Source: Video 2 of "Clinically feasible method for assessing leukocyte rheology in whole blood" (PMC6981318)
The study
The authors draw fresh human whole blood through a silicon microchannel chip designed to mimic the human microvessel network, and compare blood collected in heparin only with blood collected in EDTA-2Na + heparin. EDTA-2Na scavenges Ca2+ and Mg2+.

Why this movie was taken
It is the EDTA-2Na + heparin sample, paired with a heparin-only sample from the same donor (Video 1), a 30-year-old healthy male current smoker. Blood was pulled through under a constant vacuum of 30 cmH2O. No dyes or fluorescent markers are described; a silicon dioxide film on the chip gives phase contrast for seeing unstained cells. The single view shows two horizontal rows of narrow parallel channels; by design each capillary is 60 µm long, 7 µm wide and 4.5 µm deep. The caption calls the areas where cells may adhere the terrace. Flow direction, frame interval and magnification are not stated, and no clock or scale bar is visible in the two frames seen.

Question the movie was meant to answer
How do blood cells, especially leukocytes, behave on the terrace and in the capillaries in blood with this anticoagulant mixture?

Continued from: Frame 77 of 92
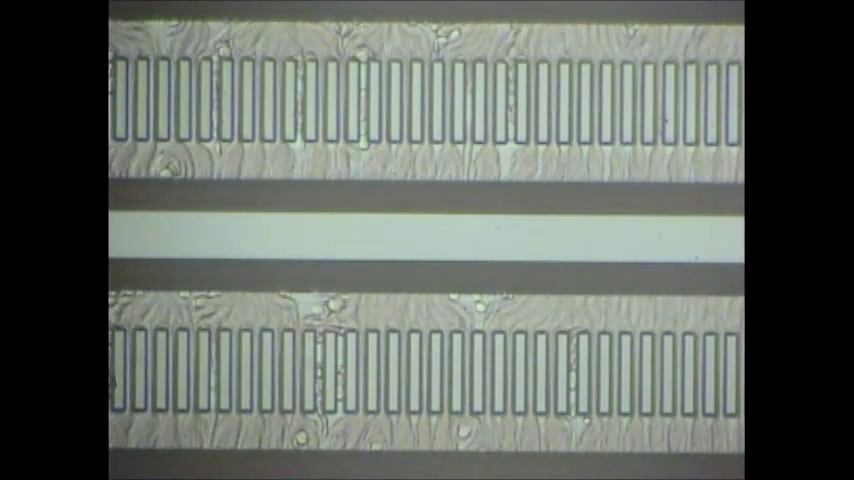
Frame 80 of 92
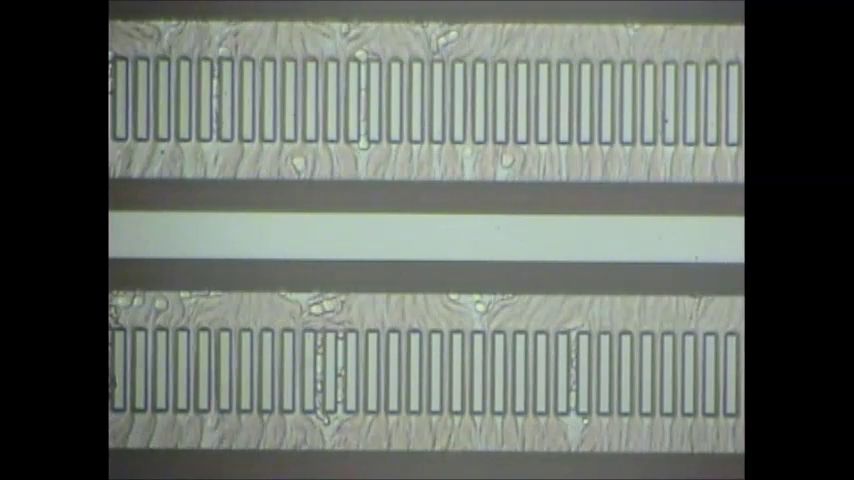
Three upper-row leukocytes complete their transits in quick succession, so most of that row is open to erythrocytes again. The first thread clears and its leukocyte lies on the terrace. Then, near the middle of the row, another leukocyte stretches from its outlet and detaches, and the fast leukocyte emerges as a smaller pale cell below its fainter thread, about five frames after entering. The first two are still angular. The first moves only slowly, its point facing downstream, which fits incomplete recoil from squeezing better than an upstream adhesive tether, although brief wall contact is possible. The slow leukocyte near that row's end has left the terrace, arguing against firm adhesion there.

In the lower row, a faint thread clears without a distinct leukocyte, and earlier emerged cells drift off. More leukocytes gather upstream near one end. Above the plug and its threaded neighbour, leukocytes crowd together and the plasma space shrinks, while plasma persists below. Another cell has now entered the capillary behind the creeping plug, so that blockage continues. Only the upper-row plug is truly fixed, its cause still unresolved.

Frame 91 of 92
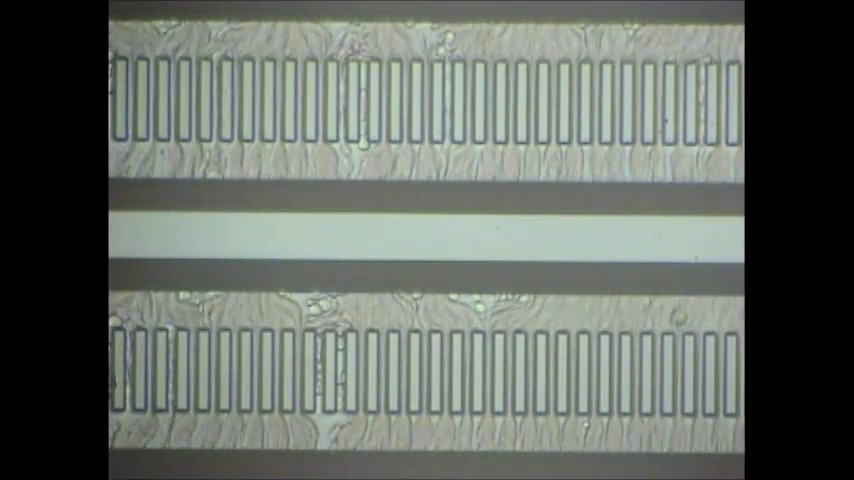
Leukocyte passage continues as slow, one-at-a-time transits. The angular leukocytes below the upper row drift off, arguing against a lasting tether. In that row, an older thread ends with a round cell below, while a leukocyte crossing the terrace near the far end disappears as a capillary there becomes threaded. In the lower row, a far thread clears and its leukocyte soon leaves. Near the other end, gathered leukocytes descend to the pillars; one capillary threads promptly, and another threads later when a pillar-top cell vanishes.

Beside the lower-row plug, short strings of cells project from the threaded outlet and disappear. They are probably erythrocytes leaving in file, so that capillary leaks cells as well as plasma. The plug's leading edge has crept about 6 µm farther and nearly reached its own outlet, which favours extremely slow deformation over firm adhesion.

The leukocyte at the upper-row plug's inlet slides sideways, and the adjacent capillary then becomes threaded, so it probably entered there; its long stay was reversible. The upper-row plug itself remains fixed, as do two cells on the terrace above the lower row's middle. For these, adhesion and mechanical trapping cannot be told apart.

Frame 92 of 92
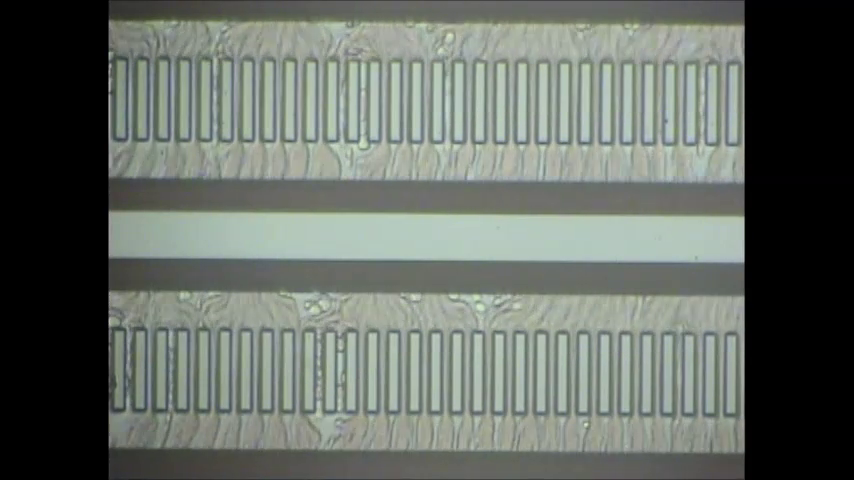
Leukocytes are still entering and slowing individual capillaries as the movie ends. The round leukocyte crossing the lower-row upper terrace near the far end is gone, and the capillary below where it lay now looks faintly granular, so it probably entered. In the upper row, a capillary near the opposite end has become threaded, with separately visible cells crowding above it.

The far-end upper-row thread now has a plasma pocket and a short file of material at its outlet. Its slowed channel is probably passing plasma while only a few erythrocytes emerge. Small cells also line the pocket below the lower-row plug and its threaded neighbour, consistent with a slow cell leak, although their source channel is unclear.

The lower-row plug now has its leading edge at the outlet, so it is finishing a very slow transit rather than sticking. The upper-row plug remains fixed, and stiffness, an aggregate or residual adhesion could hold it. Most other leukocytes passed or moved on, which fits deformation-limited transit with little lasting adhesion; comparison with the heparin-only movie is needed to attribute this to cation removal.

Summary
Human whole blood flows down through two rows of model capillaries. Most erythrocytes pass freely; leukocytes enter singly, and each slows its whole channel. Granular threads, probably erythrocytes, travel in file ahead of and behind a pale, elongated leukocyte. No clock is visible, so times are frame numbers.

About 45 threaded episodes begin and end within the movie, typically lasting about 10 frames (4-32; the longest holds several cells). Roughly four of 29 capillaries per row are threaded at once, one to eight in any frame. Obstruction rises to about a dozen capillaries at frames 31-34, falls as leukocytes emerge, rebuilds at frames 67-71 and eases by frame 80. New transits continue at frame 92.

The upper-row outlet plug never moves. The lower-row plug creeps about 44 µm, from the mouth region to the outlet, and more cells enter behind it. Two terrace cells above the lower row's middle stay fixed throughout.

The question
Most leukocytes rest briefly on the terrace or pillars, squeeze through, round up and leave (frames 34, 47, 59 and 80). Erythrocytes stream around them and lose speed mainly near slow transits (frames 31, 44 and 71). Blockage is mostly reversible and fits deformation-limited passage, with little lasting adhesion. A neutrophil model likewise ties transit time to throat size and predicts plasma leakage at channel corners (PMC3603890).

The heparin-only movie from the same donor looks very different: about 13 and 18 of 29 capillaries per row are obstructed at once, roughly 18 hold material unchanged from first frame to last, and clumps of cells stay on the terraces. Here, only one fully visible capillary is unchanged. The contrast is consistent with EDTA suppressing cation-dependent adhesion and aggregation; integrin ligand sites need a bound divalent cation (PMC5811549). It remains one donor and one field per condition, with the stage of each run unknown, and neither movie separates integrins from platelet aggregation.

The upper plug and the fixed terrace cells are exceptions; adhesion or mechanical trapping could explain them. Platelets cannot be identified securely.

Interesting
1. The two fixed terrace cells sit away from pillars while neighbours come and go; another, above the lower plug, drifts about 20 µm sideways. Some may be leukocytes held by cation-independent adhesion, or cells trapped at a surface defect or by the shallow gap. I am sure of the positions, not of identity or cause. Label CD45, reverse flow and re-image the washed chip.

2. The lower-row plug advances at about 0.4 µm per frame early and 0.55 late, while most leukocytes cross the 60 µm capillary in about 5-20 frames. An unusually large or stiff leukocyte, or an aggregate, could do this. The creep is certain; its cause is not. Label nuclei, CD45 and CD41, then vary pressure or disrupt actin with latrunculin.

3. Slow transits sometimes cluster in adjacent channels, with plasma pockets that often refill afterwards. Leukocyte crowding may divert erythrocytes and recruit further blockage. Diversion is likely; recruitment is less certain, because upstream clusters alone could explain it. Compare neighbour entry with shuffled timings, and repeat with leukocyte-depleted blood plus known leukocyte doses.

